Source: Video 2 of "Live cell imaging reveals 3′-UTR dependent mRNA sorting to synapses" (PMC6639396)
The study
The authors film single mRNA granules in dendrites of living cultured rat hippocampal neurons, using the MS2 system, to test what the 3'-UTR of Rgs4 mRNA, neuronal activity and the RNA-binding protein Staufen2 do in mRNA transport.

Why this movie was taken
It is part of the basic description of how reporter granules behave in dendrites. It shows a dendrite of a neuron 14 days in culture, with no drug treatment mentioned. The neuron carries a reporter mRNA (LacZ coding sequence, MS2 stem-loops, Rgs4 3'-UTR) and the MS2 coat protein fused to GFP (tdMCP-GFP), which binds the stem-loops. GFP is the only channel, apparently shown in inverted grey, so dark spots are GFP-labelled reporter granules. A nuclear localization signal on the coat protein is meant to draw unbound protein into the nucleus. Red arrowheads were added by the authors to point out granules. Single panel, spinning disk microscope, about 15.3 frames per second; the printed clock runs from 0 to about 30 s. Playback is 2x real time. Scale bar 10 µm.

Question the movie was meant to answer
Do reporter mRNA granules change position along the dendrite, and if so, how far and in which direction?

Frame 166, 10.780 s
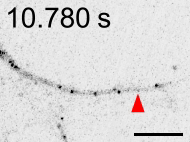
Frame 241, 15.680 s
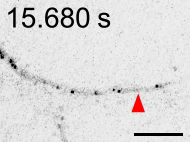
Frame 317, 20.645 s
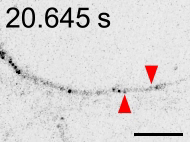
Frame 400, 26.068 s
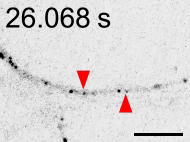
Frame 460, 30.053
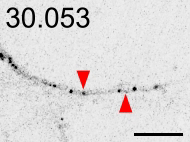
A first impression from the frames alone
Burst of departures at separated sites after a quiet spell. Seen: few runs were detected in the main dendrite from about 12.5 to 19 s. Then the first arrowheaded granule restarts at 19.2 s, the second comes in at about 19.6 s, a strong granule leaves the cluster at 20.3 s, and the granule parked for over 13 s leaves at 20.45 s. Further runs start at 21.4, 22.2, 23.9, 24.4 and 25.7 s. The first departures span most of the visible shaft within about 1.3 s and go in both directions. Inference: a dendrite-wide signal, for example a calcium rise or spontaneous synaptic activity, may release parked granules or raise motor activity. Random clustering of independent events is the main alternative. No activity readout is present.

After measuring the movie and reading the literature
Cluster of granule departures, compatible with chance
After about nine seconds in which no new RNA granule run was seen to begin in one nerve-cell branch, five runs began or came into view within two seconds, but only three were granules leaving from inside the view and the timing does not clearly exceed chance.

No activity readout exists for this movie, and a single 30 s dendrite cannot establish or exclude a shared release signal. What can be asked is which departures are real, and whether their timing stands out.

Granules of messenger RNA in dendrites alternate between resting and running. A kymograph straightened along the 41 µm shaft shows the runs. No new run start was seen between 9.8 and 19.0 s, although one earlier granule resumes at 12.1 s. Synthetic runs as bright as the faintest real ones were recovered 8 of 8 when placed in this lull; dimmer ones would be missed. Then five starts or entries fall between 19.0 and 20.95 s. Three of them leave from inside the view: two granules parked for about ten and thirteen seconds, and one from within the thick-end cluster. Drift, focus and background show no step.

Of the nine events first listed, three stand unchanged as independent departures of parked granules. The strong granule said to leave the cluster at 20.3 s came in across the image edge at 19.2 s. The 22.2 s run is the 20.95 s granule emerging. The 21.4 s run is probably the 20.45 s granule turning round. Two others came into view already moving. The 24.0 s departure follows the arrival of another granule at that spot, and nothing stays behind; yet only 1 of 9 such passages was followed by a departure.

Fourteen granule-level starts remain, ten after 19 s. Random times give so long a gap in about 9% of cases and five starts within 2 s in about 8-9%; three parked releases in 2 s are expected often (p=0.55). Tests shaped to the pattern give p=0.003-0.009, with limits drawn from the same data, in a window the authors chose for its moving granules. None of five other movies shows significant clustering, though with only 3-10 detected starts each. A neighbouring process, perhaps of another cell, is silent through the first burst.

The paper's Fig. 1c plots this episode as single tracks. Silencing activity leaves this reporter's mobility fractions nearly unchanged and does not lower tracks per dendrite (20.7 against 21.7; 27.7 against 18.6). That speaks against activity as the general trigger of runs, not against brief events. Run-and-rest motion with heavy-tailed rests is established (PMC5783941).

Seen: in one dendrite, a lull and then several starts. Inferred: mainly independent granules. Untested: any shared signal, which I put at about 6-7%.

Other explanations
1. Dendrite-wide release signal (calcium or synaptic activity). For: three departures at separate sites, in both directions, within 1.6 s after a lull; post hoc p values above. Against: unselected statistics not significant; no activity readout; the neighbouring process at lower left has no runs from 11.2 to 24.7 s, the whole first burst included, though runs before and after are clear there, and it may belong to another cell; 0 of 5 other movies; silencing does not lower tracks per dendrite. About 7%. Untested.

2. Local granule-granule influence (a passing granule dislodging a parked one). For: the S=112 granule leaves about 0.3 s after another arrives, and none stays behind. Against: of 9 passages of a travelling granule over a resting spot that I listed, 1 was followed by departure within 1 s (one further spot, S=168, dimmed from 145 to 101 but stayed). The releases at 19.4 and 20.45 s have no passer-by. Whether the two granules at S=112 left joined or in file cannot be settled, since the parked spot's brightness fell about two-fold (350 to 151) before it left. About 5% as a cause of the cluster.

3. Focus, drift or stage disturbance. Against: registration, sharpness and background show no step at 19 s. Slow sub-micrometre shifts of single spots at 16.5-19 s are seen but differ in direction. Under 3%.

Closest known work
PMC6639396 (source; opened): same movie and events, treated as single tracks; timing between granules not analysed.
PMC5783941 (Song 2018, aging Lévy walk of neuronal mRNPs; opened in passages): nearest known work. Same run-and-rest motion with heavy-tailed rests, treated particle by particle; no test of synchrony between granules in the passages read.
PMC10946522 (β-actin and Arc mRNPs in dendrites; opened in passages): straightened 1 min kymographs of hippocampal dendrites split into runs and rests; no test of coordinated starts in the passages read.
No paper on dendrite-wide bursts of RNA granule departures turned up in 8 searches (titles and openings only).
Left as new: only an unproven timing coincidence in one dendrite.

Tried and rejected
Drift, focus and background steps at 19 s: none. Repeated frames: none. Tracing the 19.0 s distal entrant back to the image edge: first clear at S about 185, not followable beyond. Brightness as a test of reversal at S=80 and pick-up at S=112: suggestive for the first, inconclusive for the second. Neighbouring process as comparison: silent during the first burst, cell identity unknown. Automatic detector across six movies: finds obvious runs, misses faint ones, merges crossing tracks, gives some slow false movers. Injected synthetic runs as positive control for the lull: 8 of 8 at the strength of the faintest real runs, failing below that. Passing granules as a trigger: 1 of 9 passages followed by departure.

